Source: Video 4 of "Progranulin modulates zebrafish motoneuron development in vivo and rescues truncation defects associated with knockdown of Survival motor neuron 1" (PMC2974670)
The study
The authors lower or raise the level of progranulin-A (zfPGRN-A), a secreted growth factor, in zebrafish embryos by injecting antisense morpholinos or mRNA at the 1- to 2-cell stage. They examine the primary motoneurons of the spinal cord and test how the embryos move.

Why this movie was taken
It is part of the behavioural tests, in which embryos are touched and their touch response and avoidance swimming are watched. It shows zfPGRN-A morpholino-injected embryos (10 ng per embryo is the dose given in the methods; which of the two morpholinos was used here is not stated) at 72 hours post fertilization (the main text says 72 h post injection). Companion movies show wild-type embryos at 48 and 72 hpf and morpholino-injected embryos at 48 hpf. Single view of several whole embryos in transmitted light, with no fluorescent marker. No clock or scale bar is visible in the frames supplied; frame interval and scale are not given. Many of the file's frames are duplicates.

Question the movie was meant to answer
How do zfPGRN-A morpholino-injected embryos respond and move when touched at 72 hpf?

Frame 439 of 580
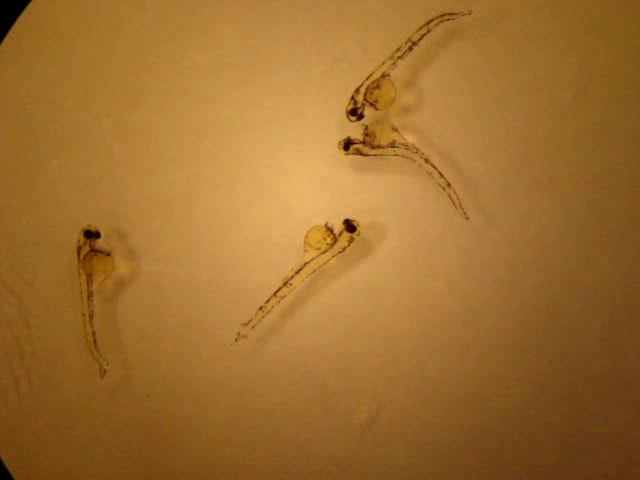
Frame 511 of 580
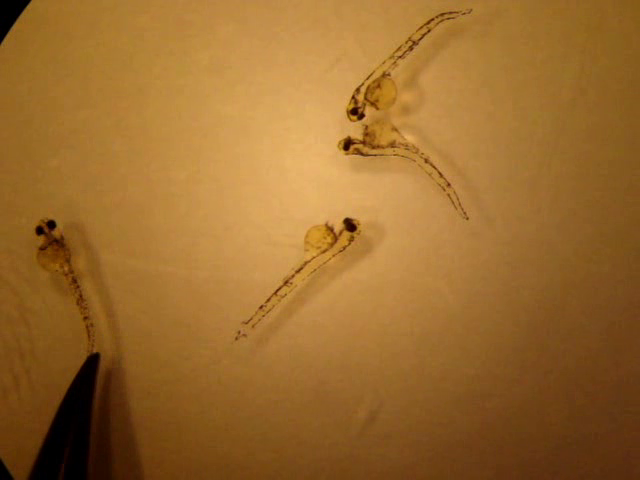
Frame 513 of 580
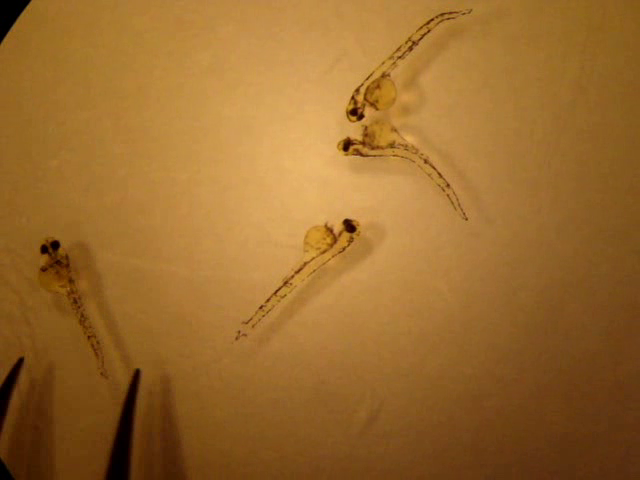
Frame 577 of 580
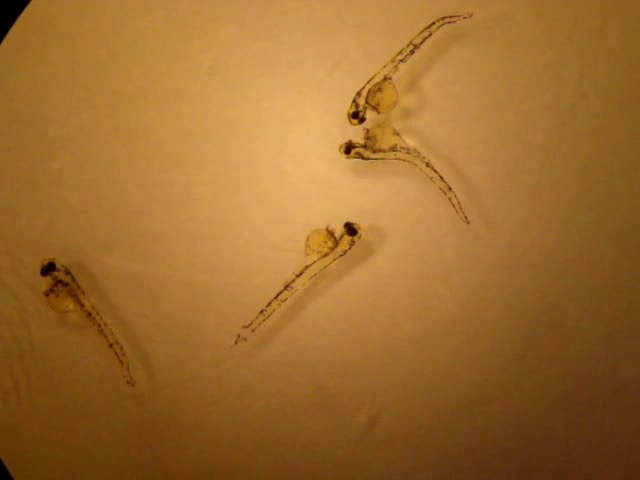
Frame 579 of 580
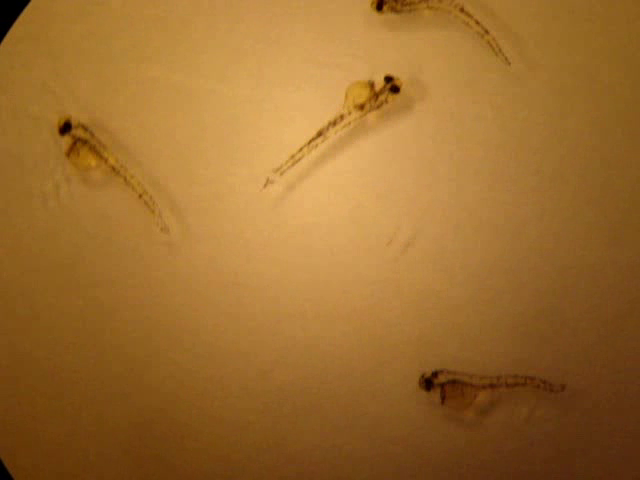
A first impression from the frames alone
Struggling is preserved while escape swimming is absent, possibly two motor programs affected differently. While its tail is held, this embryo bends strongly one way, then the other, then into a tight C (notes, 500-506). After release it does not swim (512-577). In tadpoles and larval fish a sustained grip can evoke struggling, a slow, strong alternating pattern that differs from swimming in its timing and premotor recruitment. My inference is that the knockdown may spare the strong, slow output and lose the fast, repeated drive needed for swimming. Weak stimulus after release, fatigue, curvature, injury or morpholino toxicity could give the same picture.

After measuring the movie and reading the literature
Gripped knockdown fish bend but never swim
In this one video, the embryos injected to lower progranulin that were gripped by the tail bent but did not swim off when let go, much as the authors already say, and the video is too slow and has no gripped normal fish to show that one movement program is spared while another is lost.

The tests that the two-program claim needs (a gripped control fish, high-speed video, motor recordings) cannot be run on this material. I saw no gripped fish in 3 of 3 other movies, looking at sampled frames. The claim is therefore untested as well as unsupported.

The observation itself is real. When forceps close on the lone embryo's tail it bends one way, forms an S, then a deep C, and after release it lies still. Turning is about -100 degrees in the caudal half at frame 501 and +123 degrees net at 504, with the grip point almost fixed, so bending is active. After release the eye drifts about 20 px tailward while the body rolls; no forward swim is seen. In this movie 3 of 3 gripped embryos bend: two clearly, one partly hidden and not measured.

Three measurements speak against spared struggling. Bending stops before release in 2 of 2 measurable embryos: the lone fish is nearly straight by 507-511 and freed at 512, embryo 1 is straight by 143-144 and freed about 150. The bout is about four images, so no rhythm can be read. Bends move head-to-tail at face value in 2 of 2 embryos, as in swimming, though sampling may alias this and the forceps move embryo 1. What counts the other way is that the caudal bend reverses strongly between successive images under a sustained grip, as struggling would.

Stimulus strength is a confound. Light contact on one embryo gave no clear bend, while gripping it did. The single 72 hpf wild-type larva was only lightly approached or touched and left the field between frames 206 and 207. Fish at 48 hpf were touched near the head, and one 48 hpf morphant made a short circling bout.

Biology does not favour selective sparing: primary motoneurons take part in fast swimming, escape and struggling, so their truncation would not predict intact struggling. The paper already reports preserved touch response with impaired swimming, worse at 72 h. Granulin knockouts have normal motor axons and swim like wild type at 5 dpf, and their authors suspect morpholino toxicity; the mRNA rescue that the source reports counts against pure toxicity. Cause remains untested here.

I conclude that the behaviour is real in these few embryos, its core is in the paper, and the two-program reading is unsupported. High-speed video of gripped control-morpholino siblings would be the first test.

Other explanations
1) Genuine struggling spared, swimming lost (the finding): about 5%. For: strong alternating bends under grip, no swim after. Against: stops before release in 2 of 2, face-value head-to-tail travel in 2 of 2, no gripped control. Primary motoneurons serve fast swimming, escape AND struggling, so the paper's primary-motoneuron defect does not predict sparing.
2) Stimulus difference (firm pinch versus none after release): about 60% that it contributes, compatible with the best explanation. For: light contact on 1 embryo (frames 78-88, 118-130, alternate frames viewed) gives displacement but no clear bend, while its grip does. Against: 1 of 1 wild-type larva leaves the field between 206 and 207 after light approach/contact.
3) Morpholino toxicity or ill health as root cause: about 50%. For: knockouts have normal motor axons and swim like wild type at 5 dpf. Against: the paper reports mRNA rescue (I did not open the rescue movies), and mutants may compensate.
4) Pinch injury or fatigue: about 20% contribution; untestable. It does not explain embryo 1's poor response to light contact before it was gripped.
5) Purely passive bending by the forceps: about 5% for the lone embryo. Against: the S-to-C reversal occurs with the tip almost still (x 97-104, y 354-360). Embryo 1 is less clear because its forceps move.

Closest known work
Nearest: PMC2974670 (source, opened in parts): same embryos, same response without swimming. What is left as new is only the description that bending under grip ends before release; the two-program idea is untested.
PMC4365039 (opened at passages): grna/grnb knockouts have no motor axonopathy, 5 dpf double mutants swim like wild type, authors suspect morpholino toxicity; no 72 h grip test in the passages read.
PMC2954192 (opened at passages): grna/grnb morphants have short motor axons; no swimming test in passages found.
PMC6146226 (opened at passages): primary motoneurons used in fast swimming, escape and struggling; CoLo cells in escape only.
PMC5669369 (opened at passages): tadpole struggling is slower, stronger flexions while grasped, started by prolonged stimulation.
PMC5494356 (opened at passages): riluzole effects on tadpole swimming and struggling; pharmacology, not knockdown.

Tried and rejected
Exact-duplicate test found none (compression noise), so near-duplicates were judged by frame difference. Neighbour eye tracking failed with a wrong box and was redone. Phase correlation after release gave only about 9 px shift for the lone embryo because static background is mixed in; eye tracking (about 20 px) was preferred; both are tailward by sign or small, neither shows a forward swim. Embryo 3's grip is too hidden to measure. Bend frequency was not estimated: frame rate unknown, sampling sparse. Figs 1, 2, 4 and 6-9 and the rescue, over-expression and smn1 movies were not opened. A search on progranulin knockdown and struggling gave no matching paper.

